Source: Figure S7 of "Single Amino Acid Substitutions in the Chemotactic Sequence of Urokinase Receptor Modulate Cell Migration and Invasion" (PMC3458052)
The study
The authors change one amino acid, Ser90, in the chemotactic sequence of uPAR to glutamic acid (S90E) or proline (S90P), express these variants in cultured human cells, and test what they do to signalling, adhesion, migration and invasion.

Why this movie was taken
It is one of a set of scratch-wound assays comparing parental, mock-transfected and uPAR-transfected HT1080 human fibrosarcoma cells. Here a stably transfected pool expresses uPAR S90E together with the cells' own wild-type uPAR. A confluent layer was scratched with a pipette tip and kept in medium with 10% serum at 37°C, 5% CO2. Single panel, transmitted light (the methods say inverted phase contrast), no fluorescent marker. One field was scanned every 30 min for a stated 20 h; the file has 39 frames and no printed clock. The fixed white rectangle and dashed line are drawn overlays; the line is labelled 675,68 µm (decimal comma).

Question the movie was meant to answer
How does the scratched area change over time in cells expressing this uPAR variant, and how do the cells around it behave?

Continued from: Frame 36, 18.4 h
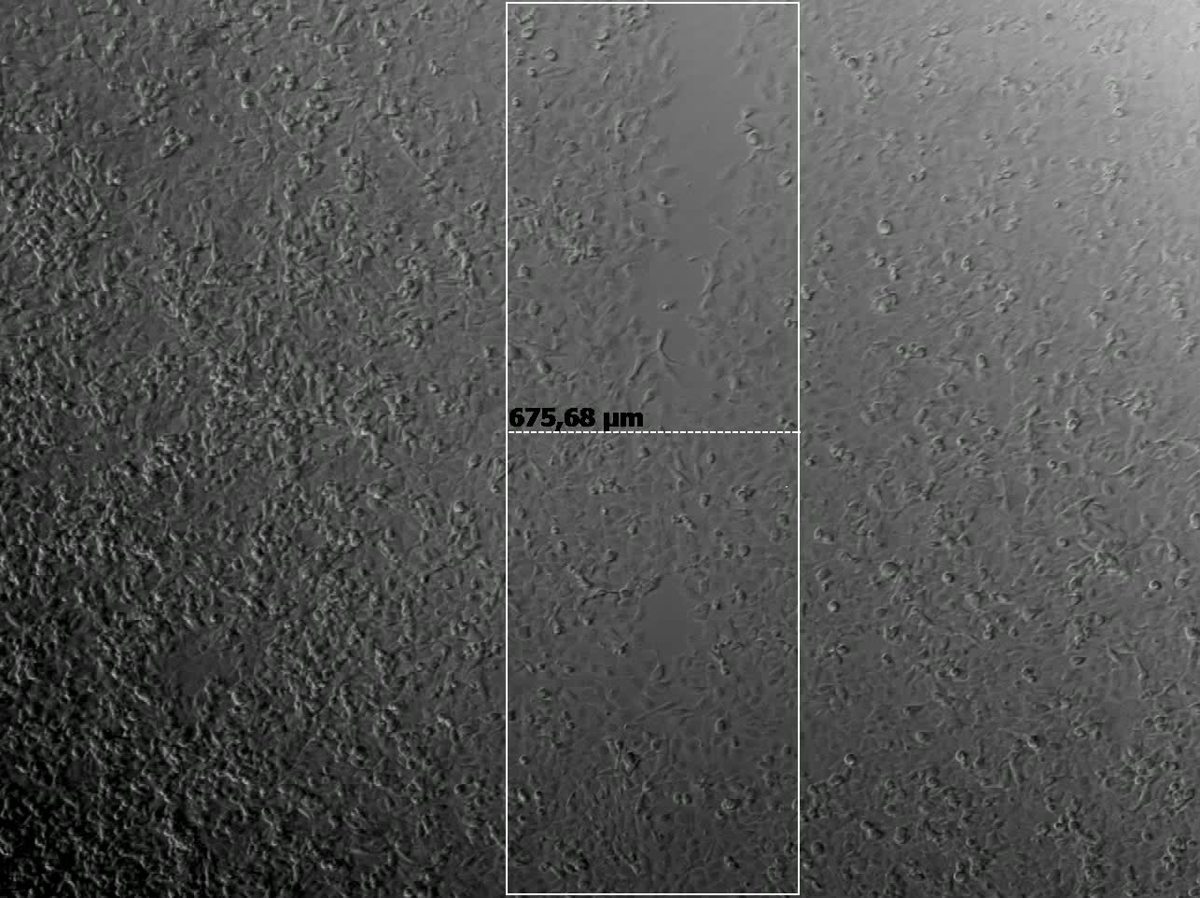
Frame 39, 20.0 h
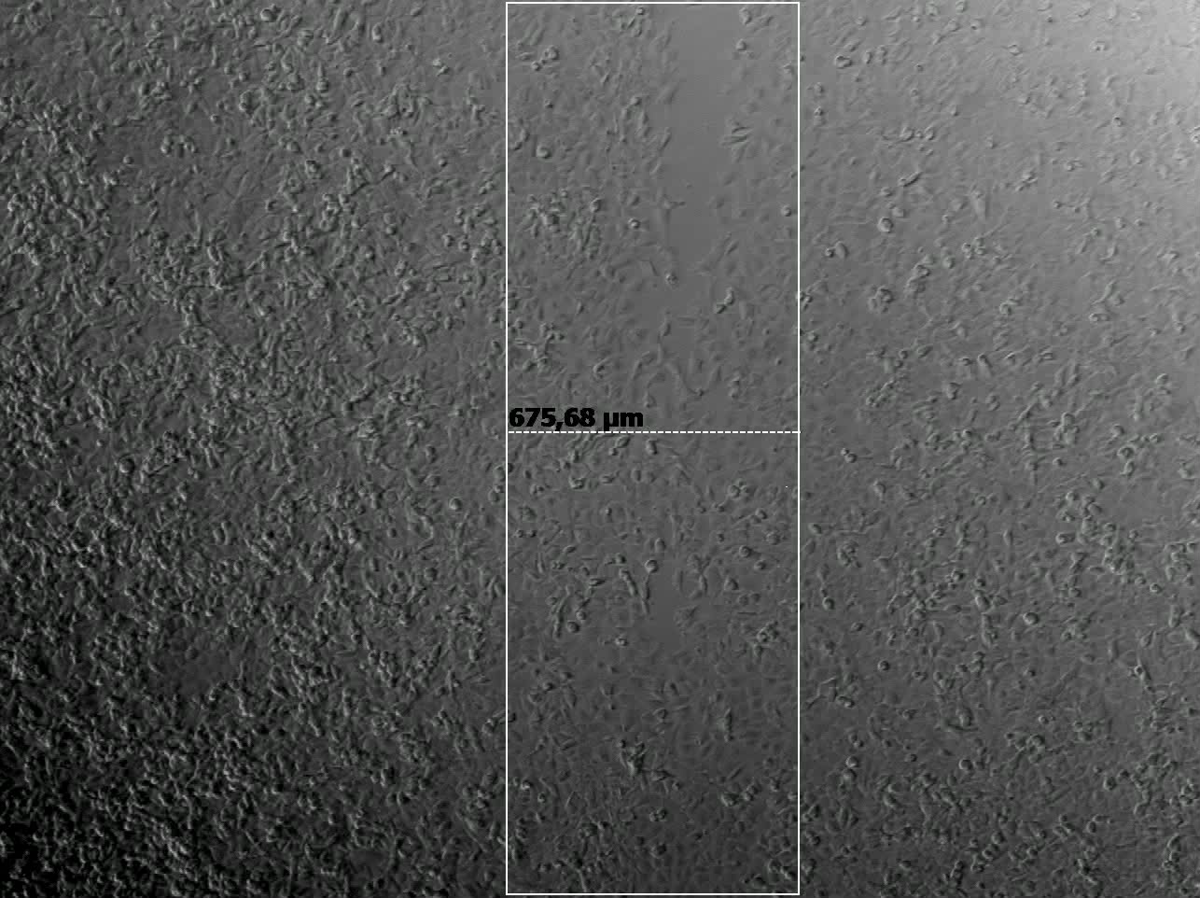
The cells are still invading at 20 h, leaving the wound mostly but not fully closed, with about 5% of the outlined area open. The enclosed lower pocket has shrunk to a strip about 60-80 µm wide, from about 130 µm, with a cluster of elongated cells along its left edge, so sideways entry now dominates. The middle bridge persists. The branched cell at the foot of the upper lane is still there: it has hardly moved since 18.4 h, but has drawn out a long process toward the right-hand cells, so it spans the opening by stretching rather than by crossing it. That lane remains open, roughly 110-150 µm wide.

At its top the two sides behaved differently. The left front averaged about 16 µm/h over the whole movie, the right only about 8 µm/h, so the level stays open because the late right margin never caught up. This fits semi-independent mesenchymal crawling with local differences in supply or vigour. Flank cells keep rearranging; the smooth left-flank patch persists with faint elongated cells inside, favouring flat or sparse cells over bare substrate.

The S90E/wild-type pool clearly remains motile, yet closes last of the set: in the companion movies the parental and mock wounds had closed by about 18 h, and the wild-type-uPAR and S90P wounds by about 14 h. With one field each, this suggests slowing by S90E but does not establish it.

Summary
HT1080 fibrosarcoma cells invade free space mainly by individual crawling: protrusion, adhesion to serum-coated substrate, then rear retraction. uPAR can influence this through vitronectin, integrins and formyl peptide receptors, although no molecular step is visible here. The scratch left a nearly bare lane of about 600 µm inside a 676 µm outline. Cells entered from both sides within about 1-1.5 h and kept a nearly steady pace for 5 h (about 23, then 21 µm/h per front). The pace then eased to about 17 by 7.9 h and 15 by 10.5 h, and dropped to 9-10 µm/h from then to 15.8 h. The left front was faster than the right for most of this. Single cells left the right margin by 5.8 h; one crossed about 200 µm at about 40 µm/h, while a neighbour turned back. The lower fronts met at about 12-12.6 h, and the middle was bridged from about 16.3 h, leaving an upper lane and a lower pocket. At 20 h the pocket was a 60-80 µm strip and the upper lane was still 110-150 µm wide. Followers kept the invaded strips populated, and leading cells divided at about 12-12.6 h, so division contributes, by an unmeasured amount.

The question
The movie answers clearly how the wound changes. The open fraction of the outline falls from about 90% at 0 h to about half at 5.3 h, 25-30% at 10.5 h, 12-15% at 15.8 h and about 5% at 20 h: substantial but incomplete closure, decelerating and uneven along the lane. Cell behaviour is largely answered: ragged fronts, cells crossing or retreating alone, and flanks that rearrange without net flow toward the wound indicate loosely coordinated migration. The effect of S90E is only suggested. In the companion movies the wounds of parental and mock cells were about 98% closed at 15.8 h and closed by about 18 h; wild-type-uPAR and S90P wounds closed by about 14 h. The S90E pool nearly matched parental and mock cells at 5.3 h, then fell behind. Other papers report that Ser90-to-Glu prevents agonist-triggered FPR1 activation (PMC5721612, PMC5430962), which would fit, but these are single fields with different starting gaps, and nothing here reports FPR1.

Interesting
First, a lone cell crawled about twice as fast as the fronts advanced, so closure here seems limited by direction, persistence or supply of cells rather than by crawling speed. The track is certain; how typical it is, is not. Edge cells as a whole are no more aligned with the wound than those behind them, so turning along the edge is a weak explanation. Tracking labelled nuclei, with Golgi or Rac polarity and with and without FPR1 blockade, would test it.

Second, leaders round up and divide at the edge (12.1-12.6 h, and probably again at 17.4 h), which adds cells but interrupts crawling. The first division is almost certain; its net effect on closure is unknown. A division blocker in all five cell types would separate the two effects.

Third, opposing fronts merge without a visible seam, suggesting weak contact inhibition, and the upper right margin started late and advanced only about 8 µm/h against 16 µm/h opposite. The delay is certain, its cause unknown: local damage, low density or variable S90E expression in the pool. Labelling the two sides differently, replicate scratches and staining for transfected uPAR would distinguish these.

